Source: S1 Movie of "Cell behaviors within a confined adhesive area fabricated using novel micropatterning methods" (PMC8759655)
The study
The authors develop ways to pattern a coverslip or plastic dish coated with Lipidure, a non-adhesive polymer. The coating is altered locally, either by air plasma through a mask with holes or by a scanning laser on a gold-coated coverslip, with the aim of making chosen areas adhesive. They then follow cells on these surfaces.

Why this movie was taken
It is a basic test of the substrate. A suspension of Dictyostelium cells (AX2 is the strain given in the methods) was placed on a surface patterned with circular areas 100 µm in diameter, designed to be adhesive. Single panel, grey-scale, most likely phase contrast, with no fluorescent marker mentioned. The patterning method is not stated for this movie; the plasma-and-mask method is likely. The methods give 10 s between images in general, but no clock or scale bar is evident in the supplied frames, and about half of the 800 frames seem to be duplicates. In the general protocol, the medium is later changed several times; whether this is included here is not stated.

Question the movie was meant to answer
How do the cells behave after being placed on the patterned surface, and where, if anywhere, do they attach?

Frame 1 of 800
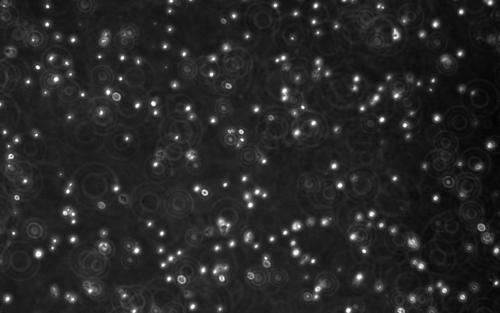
Dictyostelium amoebae have just been put over the patterned surface and are probably still sinking onto it. These are single cells, roughly 10 µm across, that crawl by pushing out actin-driven pseudopods and gripping the substrate with short-lived contacts. From other work, they lack true integrins and instead use membrane proteins such as SibA, linked to actin through talin, which lets them stick to many surfaces, including bare glass. Lipidure, a phosphorylcholine polymer, holds a layer of water that should deny them that grip, so the experiment asks whether they attach only in the 100 µm circles where the coating was altered.

For now the cells look rounded and unspread. Many are compact, bright bodies, and none shows a clear pseudopod or the flattened, irregular outline of a crawling amoeba. They also lie at different depths: some are near focus, while others appear only as wide, faint diffraction rings, as expected of cells well away from the focal plane. They are scattered across the field, singly or in small groups, with no obvious circular islands. The few groups could be cells sticking to one another or chance overlap at different heights. A single frame cannot show which cells, if any, are already attached.

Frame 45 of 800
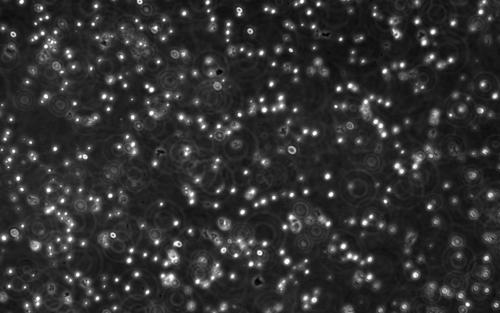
The suspension is still raining cells onto the substrate, and many that have landed cannot hold on. The compact, bright cells roughly double in number, while broad diffraction rings come and go from one moment to the next, as expected if cells are still sinking or drifting through the fluid above. From about frame 20 many round cells slide together, downward and slightly left in the field, by about one cell width every 15 to 20 frames. Crawling amoebae would scatter in all directions, so slow flow, or sliding on a slope, is carrying cells that rest on Lipidure without binding. Other round cells among them hardly move, which suggests some grip.

Better evidence of adhesion comes from a few scattered cells that turn dark and irregular in outline, the first early in the interval and others later. In phase contrast, this fits a rounded cell thinning as it spreads, probably by actin-driven protrusion and new substrate contacts. Most neighbours remain round and bright. The darkened cells are too few and scattered to outline the 100 µm circles, so selective attachment cannot yet be judged.

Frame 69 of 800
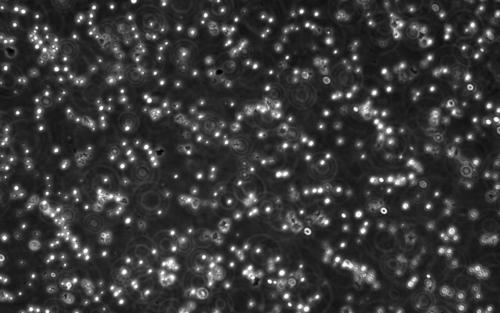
Rounded cells are still arriving, and a steady drift now carries the loose ones into contact with those that hold. Most round cells slide the same way, downward and slightly left, by about one and a half cell widths over the interval, while others and the few dark, irregular cells hold their places. Short rows and clumps lengthen as newcomers join: one row toward the right grows from about three cells to six or more, and a nearby diagonal band thickens. A shared heading fits passive transport over Lipidure, with cells stopping where they meet an obstacle or find some grip.

Mutual adhesion may then keep neighbours together. From other work, the calcium-dependent adhesin DdCAD-1 mediates cell-cell contact early in development and is enriched on the plasma membrane soon after starvation begins (PMC3316131); whether these cells have reached that state is unknown. cAMP-driven streaming is unlikely, because the cells remain round rather than elongated head to tail.

The fixed dark cells strengthen the case for attachment, and another has appeared near the edge of the field. Neither the dark cells nor the clumps trace 100 µm circles, so selective adhesion is still not evident.

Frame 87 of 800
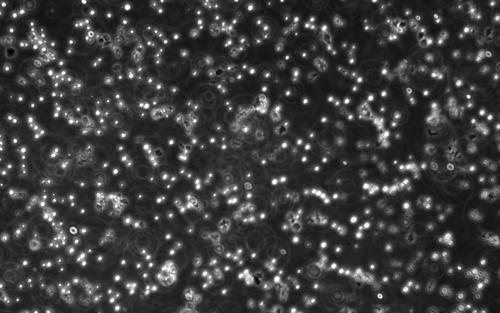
Drift continues to pack loose round cells against ones that hold, so groups tighten faster than cells spread. Nearly all loose cells still slide downward and left together, about a cell width every 15 to 20 frames. The long row on the right soon separates into a compact cluster of about three and a curved chain, each of which holds together. A looser row nearer the centre closes its gaps and bends, and the large clump near the lower edge becomes denser and rounder. Transport explains how cells meet; that the groups then keep together suggests mutual adhesion, perhaps through DdCAD-1, although fixed cells beneath or beside them could also hold them.

Some cells are gripping the surface as well. The older dark cells stay in place, and a few more turn dark, mainly toward the right. One of these changes from a compact patch to a crescent, which favours active spreading by actin protrusion over a passive change in focus. The dark cells remain sparse and do not fill 100 µm circles, so patterned adhesion is still unproven.

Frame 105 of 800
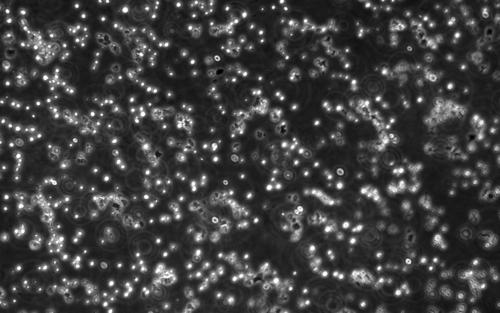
Small groups are joining into larger ones at fixed places, while the loose cells around them stream past. The drift now heads more to the left than downward. On the right, two neighbouring clumps merge, with other cells filling in, into one broad irregular mass. Below the centre, two loose clusters become linked by a row of round cells, and a nearby pair grows to about four. The curved chain keeps both its shape and its place as its cells press closer. If cohesion alone held these groups, the drift should carry them along, so some of their members probably grip the surface and stop the rest. Cells still drop in from above, so settling and drift both feed this growth.

The older dark cells hold their positions, and one near the centre repeatedly changes outline without leaving, as expected of an attached amoeba extending and retracting protrusions. A dark cell is also distinct now within a clump on the left, so clumped cells may be starting to grip as well. The broad mass on the right still has no sharp circular edge and few clearly spread cells, so it could be an aggregate held at a few points or the start of a filled adhesive area.

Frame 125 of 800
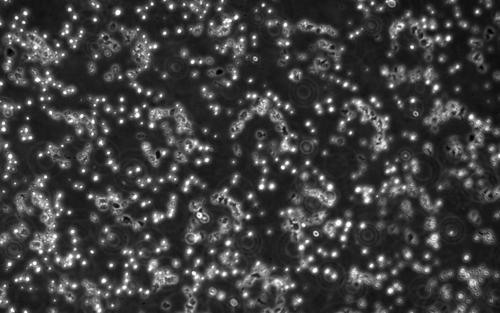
Adhesion now seems to be taking on a pattern. Several cell groups have resolved into curved bands around emptier centres, spaced fairly regularly and each about ten cell widths across, as expected if 100 µm adhesive circles lie beneath them. Near the centre, two arms fill in and join as an arch. The broad mass on the right opens into an arc, so part of an adhesive circle now fits it better than a free aggregate.

Dark, irregular cells have become more frequent within several bands and largely hold their places. Two in a lower-left group darken side by side and remain there, fitting amoebae that spread by actin protrusion after gaining a grip. Most loose cells between bands stay round and bright and keep drifting, as expected of cells resting on Lipidure.

The bands are thickest along the upper and right sides of the presumed circles. Loose cells have been arriving from above and from the right, so they are probably caught at the first adhesive edge they meet and then hold up those behind. The drift swings during this interval, from mainly leftward to left and upward. The outlines remain incomplete, so the match to the pattern is probable rather than proven.

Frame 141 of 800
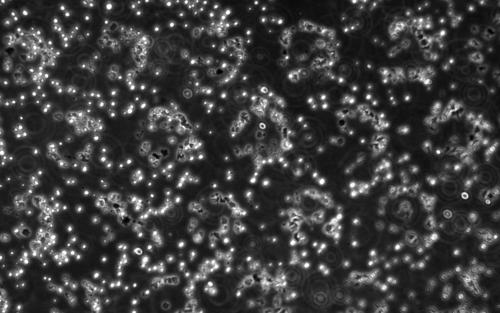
The adhesive pattern is now showing through more clearly, as several partial arcs fill in toward rings of similar size and regular spacing. In the upper middle, cells gather along the open sides of an arc to make a nearly closed outline, and the central arch gains cells along its lower side. Repetition across the field makes 100 µm circles the likeliest cause; random clumping would not space itself this way. The loose cells now drift left and upward instead of left and downward, so they meet the lower and right edges of each circle. The lower sides fill accordingly, which supports rims as traps for drifting cells. A change of heading also fits a slow flow better than a fixed slope of the surface.

More amoebae are gripping within these groups. On the left, one cell darkens gradually, while the dark area beside another widens and divides into irregular lobes or adjacent cells without leaving, which fits actin-driven spreading on an adhesive patch. Cells between rings mostly stay round, though some form a chain that reaches a ring, so cohesion may still add cells. Some rim cells may also have crawled outward until they met Lipidure, but no such journey can be followed here.

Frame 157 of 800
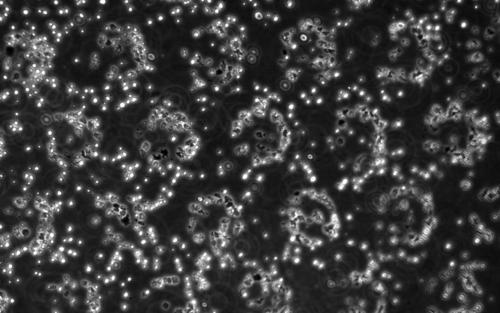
Drift is bringing loose cells onto the adhesive islands, so the ring pattern sharpens while the ground between thins in places. A round-cell cluster between the two upper-left groups has largely dispersed: its cells slide up and left with the others, toward the flank of the far-left island, where a few arrive. Below the centre, one group now forms a nearly closed ring around a few inner cells, and another near the lower edge opens from a clump into a ring.

On the left, cells close most of a ring's lower side by about the middle of the interval, with dark, irregular cells bridging the gap. This suggests that cells are spreading at the rim, not just piling up there. Older dark cells elsewhere change outline but stay in place, fitting attached amoebae extending and retracting protrusions.

Round cells also line up in chains between rings, probably linked to each other where substrate adhesion is weak. Interiors stay emptier probably because drifting cells meet a circle at its edge and, once stopped, hold newcomers there; a stronger grip at the rim is not excluded.

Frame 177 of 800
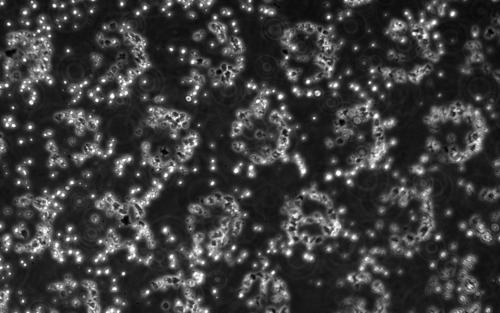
Substrate grip is now spreading through the rings cell by cell. In an upper-middle group, one dark patch becomes a cluster of several dark, angular cells early in the interval and stays there, as expected of rounded cells flattening by actin protrusion. On the left, an attached cell draws a broad, lobed outline into a smaller star without leaving its place, fitting protrusion and retraction around maintained contacts. More rim cells show dark, irregular centres, and the central ring's lower side is better filled.

Not every rim is stable: one left-hand ring loses cells along its side and lower edge, so the closure noted earlier was partly temporary. Its round cells were probably held by neighbours rather than by the surface.

Between rings, round cells remain in chains, one shortening into a compact rod, consistent with cohesion persisting where Lipidure denies grip. A few cells now occupy some interiors, including a right-of-centre ring, which suggests the circles' centres can also hold cells, though attachment there is uncertain.

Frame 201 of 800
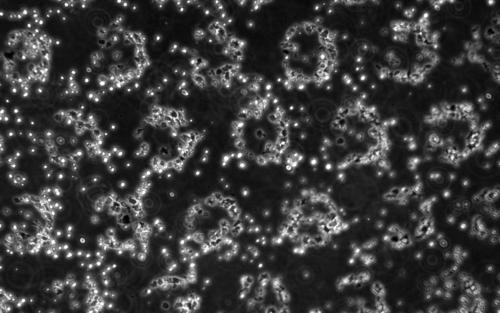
Cells are being sorted by how well they are held: some rims tighten while weakly held stretches pull away. The upper ring right of centre becomes cleaner and almost complete, and the ring below and left of centre fills its lower side. By contrast, the lower-right arc breaks into separate clumps, and the ring immediately left of the central one first gains a lower rim, then draws its right side outward into a point. Cohesive rafts that are anchored only here and there would deform this way, pulled by cell crawling, contraction or fluid flow.

Inside this last ring, a dark, star-shaped cell changes outline but stays put as the rim shifts, which fits firm attachment. A cell inside the central ring also darkens, probably by spreading, strengthening the case that interiors are adhesive too.

Between islands, a loose chain of round cells compacts into a bridge reaching toward the distorted ring, as expected where cells hold each other better than Lipidure. The compact rod noted earlier shortens into a round clump beside the lower right of the central ring. Its cells therefore stay together while most unattached neighbours continue to drift up and left.

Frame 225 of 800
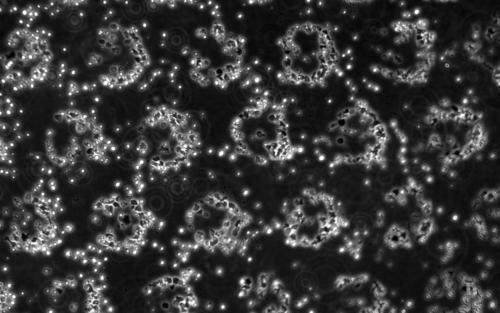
Cohesive rafts are being pulled back toward the circles' outlines in some places and torn in others, so the rims are still remodelling. In the ring immediately left of the central one, the right side that had been drawn to a point retracts around the middle of the interval and rounds into an arc. The star-shaped cell inside stays put, though it loses contrast. This favours a raft held at a few anchors and recoiling as cells let go or contract, probably helped by crawling.

The central ring does the opposite: its lower side opens as cells bunch into a dense clump at the lower right, where the round clump left by the rod also presses in. Its inner dark cell does not move. Cell-cell cohesion there probably exceeds the rim's grip. The ring below and left of centre now bulges outward to a point on its right.

Elsewhere, a left-hand arc gains its outer and lower sides. Between islands on the right, round cells form a chain that briefly reaches the ring below, then shortens to a curved row nearer the ring on its left. Loose cells are still drifting left and upward there, so the chain is probably linked internally but barely held by Lipidure.

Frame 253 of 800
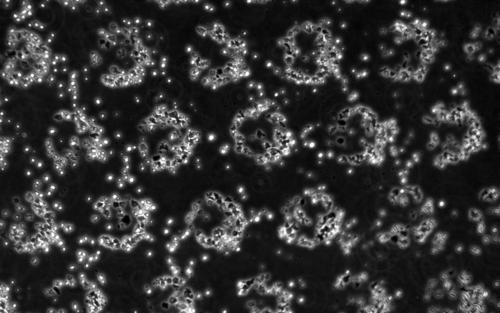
Drift is delivering weakly held cells to the islands, where torn rims re-form over anchored cells. The round-cell chain beside the ring right of centre moves in and merges with its right flank about midway, leaving a bulge, while the dark cells inside keep their places. The chain closes the gap moving up and left, the way its loose neighbours move, so flow probably carried it and cell-cell contact kept it together and held it at the rim.

In the central ring, cells from the dense lower-right clump seem to loosen into an arc that restores the lower side, so that breach was temporary. The ring below and left of centre draws in its ragged lower-right fringe and becomes rounder, fitting cohesion and contraction.

Substrate grip also advances: in the ring immediately left of the central one, a rim cell near the star-shaped cell turns dark about midway and stays so, probably by spreading. Diffraction rings are fewer by the end, so sedimentation may be slowing. Recovery is not universal: the lower-right group stays in separate clumps.

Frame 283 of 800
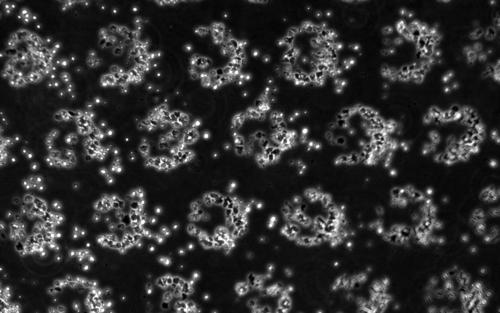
Cohesive rafts are still settling onto the anchored cells, and the ground between islands is clearing. The lower-right group draws its separate clumps into a broad arc with only the left side open, and many of its cells now have dark centres. Across the field the islands are thicker on the right than on the left. Loose cells still drift left and upward, so the full side faces the arriving cells and the open side lies downstream; flow explains this shared bias better than any property of single islands.

Weak stretches still fail. The central ring extends a short tail of round cells from its top around the middle of the interval, while its lower left thins and cells move inward. In the ring immediately left of it and in the one diagonally below, the right flank folds inward. A compact, very dark cell in the latter keeps its place throughout, as it has for many frames, so it is firmly attached.

A chain of round cells that reached the ring below and left of centre breaks up, and some end nearer the neighbouring island, as expected of cells barely held by Lipidure. The ring's left rim loosens, while its right rim shows larger dark, angular cells, probably from further spreading.

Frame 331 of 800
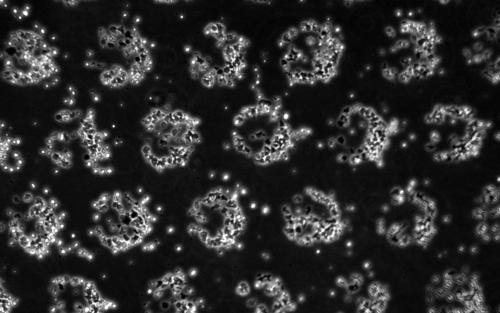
Loosely held cells are still being cleared from the ground between islands, and several rims are consolidating over anchored cells. Practically every loose round cell that moves heads left and upward. At the far upper left, the round cells beside one island become fewer as its right flank, which faces this drift, grows denser; some probably lodged there.

Of the two rings with inward-folded flanks, the one immediately left of the central ring rounds out first. The one diagonally below recovers mainly in the second half, when its right flank and separate upper and lower pieces rejoin. The compact, very dark cell inside it holds its place throughout, and more dark, angular cells surround it by the end, which fits further spreading on an adhesive surface.

The central ring restores its lower left, so that thinning was temporary, while its upper tail stretches into a thin file of round cells, probably linked to each other but hardly gripping Lipidure.

Cohesion also fails: in the left-hand island above the recovering lower ring, the upper arm separates from the right flank about midway and stays apart. Both pieces remain near the presumed circle, so each probably has its own anchors.

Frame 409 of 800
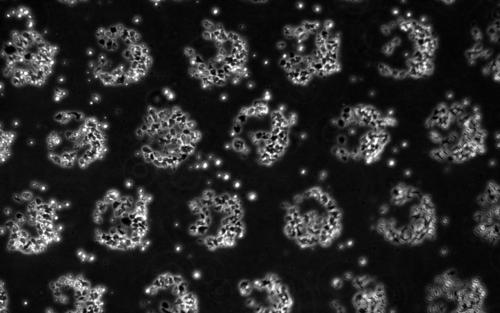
Amoebae are now occupying the interiors of some circles, so whole patches, not just their rims, probably offer grip. In the island just left of the central ring, cells fill the open middle progressively, mostly in the second half, leaving a nearly continuous disc of dark, angular cells. Its outer limit hardly changes, as expected if cells crawl or are pushed inward and spread but cannot grip the surrounding Lipidure. The far-right island in the same row also fills in late.

The left-hand island, whose upper arm and right flank had come apart, largely reassembles: the straight flank bows outward and settles into an arc along the presumed edge, while cells fill in behind it. Cohesion to anchored neighbours and crawling probably drive this.

Rafts elsewhere still tear. The central ring opens at its left side as its cells bunch to the right, and its tail of round cells disperses. The compact, very dark cell remains anchored in the island below and left of the filled one. Islands generally stay thinnest on their left, the downstream side for the loose cells, which are now few and still drift left and upward.

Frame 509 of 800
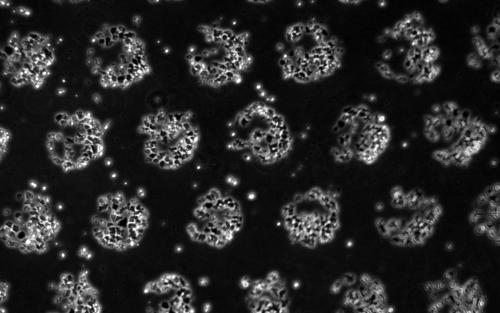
Amoebae keep rearranging inside the circles while the islands' outer limits stay nearly fixed, as expected if they can crawl on the patches but rarely past the Lipidure edge. The island with the compact, very dark cell shows this best. Its straight right flank bows into an arc early, then cells fill the interior until dark, angular, spread cells occupy most of the patch around that persistent cell. On the left-hand island, separate groups link up along the open side, leaving small gaps inside.

The central ring closes much of its outline late, and cells also occupy its middle. Filling is reversible, though: the far-right island in the same row splits open again on its left. Gaps therefore probably reflect shifting balances between cohesion, contraction and grip rather than non-adhesive centres.

Round cells between islands become fewer. From a loose group below the central ring, two drift left and upward to the near edge of the filled island and stop there, while others lag or stay almost fixed. Passive transport to the next adhesive edge therefore accounts for part of the clearing, and a few cells are held on the Lipidure without spreading.

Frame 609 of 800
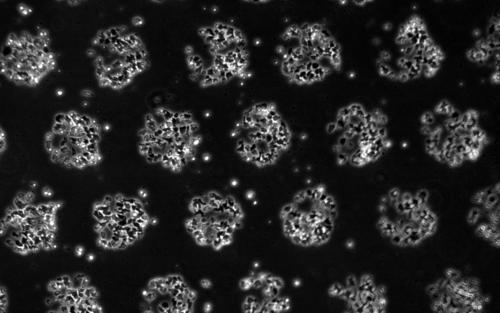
Amoebae are now spreading over more of each patch's area, so several rings turn into nearly whole discs. The central ring closes its open left side and fills its middle, mostly in the first half, and then keeps only small shifting gaps. The far-right island in that row, split before, re-forms a broad, ragged sheet, and the dense right-hand mass of the island between them loosens across its patch. This fits cells crawling apart as substrate grip gains on cohesion, and it strengthens the case that patch centres are adhesive.

The Lipidure boundary still holds. The island left of the central ring pushes out a pointed right edge near the middle of the interval, which then rounds off, as expected of cells that protrude past the edge but find little hold. Late on, another of the loose cells from below the central ring drifts up to this island and stops at its edge.

Coverage stays dynamic: two upper-row islands remain open on the left, and a slit opens late in the patch below the central ring. The compact, very dark cell shifts by about half a cell width, fades and is no longer distinguishable among its neighbours by the end, so its long anchorage may have ended.

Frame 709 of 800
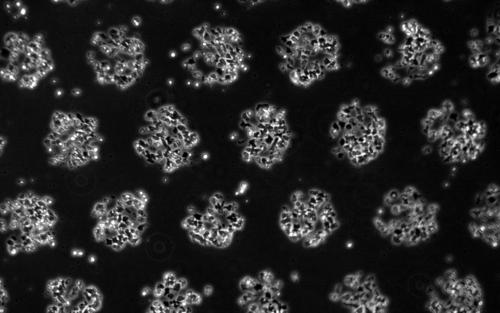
Amoebae have now largely colonised the patches, and the crowd keeps opening and resealing within nearly fixed limits. The island left of the central ring shows this best: clefts cut into its top and sides early, leaving lobes joined at the middle, then cells close most of them in the second half. Lobes probably separate as cells crawl apart or contract together, and reseal as cells protrude over grippy surface. Resealing also fits earlier evidence that patch interiors are adhesive.

Coverage evens out elsewhere. In the upper row, the second island opens on its left before closing again, and the next, long open on that side, fills late. The left sides are catching up although the loose cells still drift left and upward, so attached cells are probably crawling across the patch, not waiting for newcomers. Yet the far-left island of that row opens a central gap, and the far-right one below it splits again.

On the Lipidure, a few round cells persist. Some move with the drift, others stay fixed, and a few near the central ring close into a clump without spreading, so they touch or stick to each other without gaining a firm foothold.

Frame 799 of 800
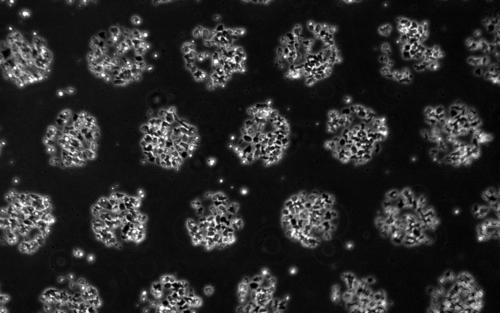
Substrate grip now largely confines the amoebae to the patches, within which they keep crawling and regrouping. The island left of the central ring closes its clefts and draws in its pointed sides to become a compact disc by late in the interval, as expected when protrusion refills adhesive ground but Lipidure offers no foothold beyond it. The far-left upper island seals its central gap early. Holes remain temporary and local: the third upper island, recently filled, reopens on its left and closes only partly, and the last full one there stays split.

On the Lipidure, the clump near the central ring separates early, so its cells were only loosely joined. One stays fixed while another travels about two-thirds of a patch diameter, up and left, to the edge of the compacting island. Every stray that moves, wherever it lies, takes this same heading, and the freest ones keep a similar pace. A persistent drift fits this better than self-propulsion. The strays that do not move are probably held at weak spots on the Lipidure, without spreading.

Dense, recurring occupancy answers the movie's question: lasting attachment with spreading is essentially restricted to the circles.

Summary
Dictyostelium cells settle everywhere but stay and spread only where the surface lets them grip. Times are frame numbers, as no clock is shown and many frames seem duplicated. At frame 1 the amoebae are round, scattered and partly still sinking. From about frame 20 the round cells off the patches slide together in one direction, while those on the future patches mostly hold their place. By frames 45–105 a few cells have darkened and spread, probably by actin-driven protrusion, and drifting cells pile up against held ones in chains and clumps. Curved bands appear by frame 125 and regularly spaced partial rings by 201.

Loose cells are most numerous near frame 120, then decline steadily, with about a quarter of that density left at 409 and about a twentieth at 799. Some tracked cells drift onto an island and stop; others leave the field. The decline has no abrupt step, so a sudden wash is unlikely. Rims tear and re-form around anchored cells. From about frame 331, spread cells fill the interiors unevenly, and by 799 most islands are crowded, ragged discs. Gaps still open, but from 409 onward island diameters hardly change. Attachment is thus dynamic for each cell but stable for each patch.

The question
The movie answers this clearly for where cells attach, and partly for how. Cells land without visible preference (frame 1). Selective holding begins before the pattern is visible: between frames 45 and 69 almost all round cells off the future patches move, against about a quarter of those on them, and the few clearly dark, spread cells lie on them. Cells then build partial rings (125, 201) and finally cover most of each patch (799). The few cells left between islands stay round; some are immobile but do not spread. The regular array fits the designed circles, although the pattern itself is never imaged and no scale bar confirms 100 µm. Occasional protrusions past the edge do not last. The movie does not show the adhesion molecules or the forces holding cells together.

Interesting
1. A drift sorts the cells. Unattached cells all move the same way throughout, at first down and left, then, from about frame 120, up and left, roughly one patch diameter in 150 frames for free cells. The turn argues against a fixed tilt and for slow flow, for instance convection, but its source is not shown. Tracer beads, a sealed chamber or a rotated dish would test it.

2. Rims fill before centres, and the side facing the drift fills first: upper and right sides early, lower sides after the drift turns, left sides last. Patches thus probably trap drifting cells at the first adhesive edge, and crawling later evens out coverage. The match in direction is clear; a difference in the coating at the rim is not excluded. Reversing the flow and imaging the coating would separate these.

3. Cell sheets tear, recoil and reseal (201–799), as if cohesion and contraction compete with substrate grip. Gaps are certain; mechanical tension is a guess, since crawling or flow could open them. Cells lacking DdCAD-1, myosin II, or talin or SibA, combined with traction-force measurements on patterned soft gels, could tell these apart.

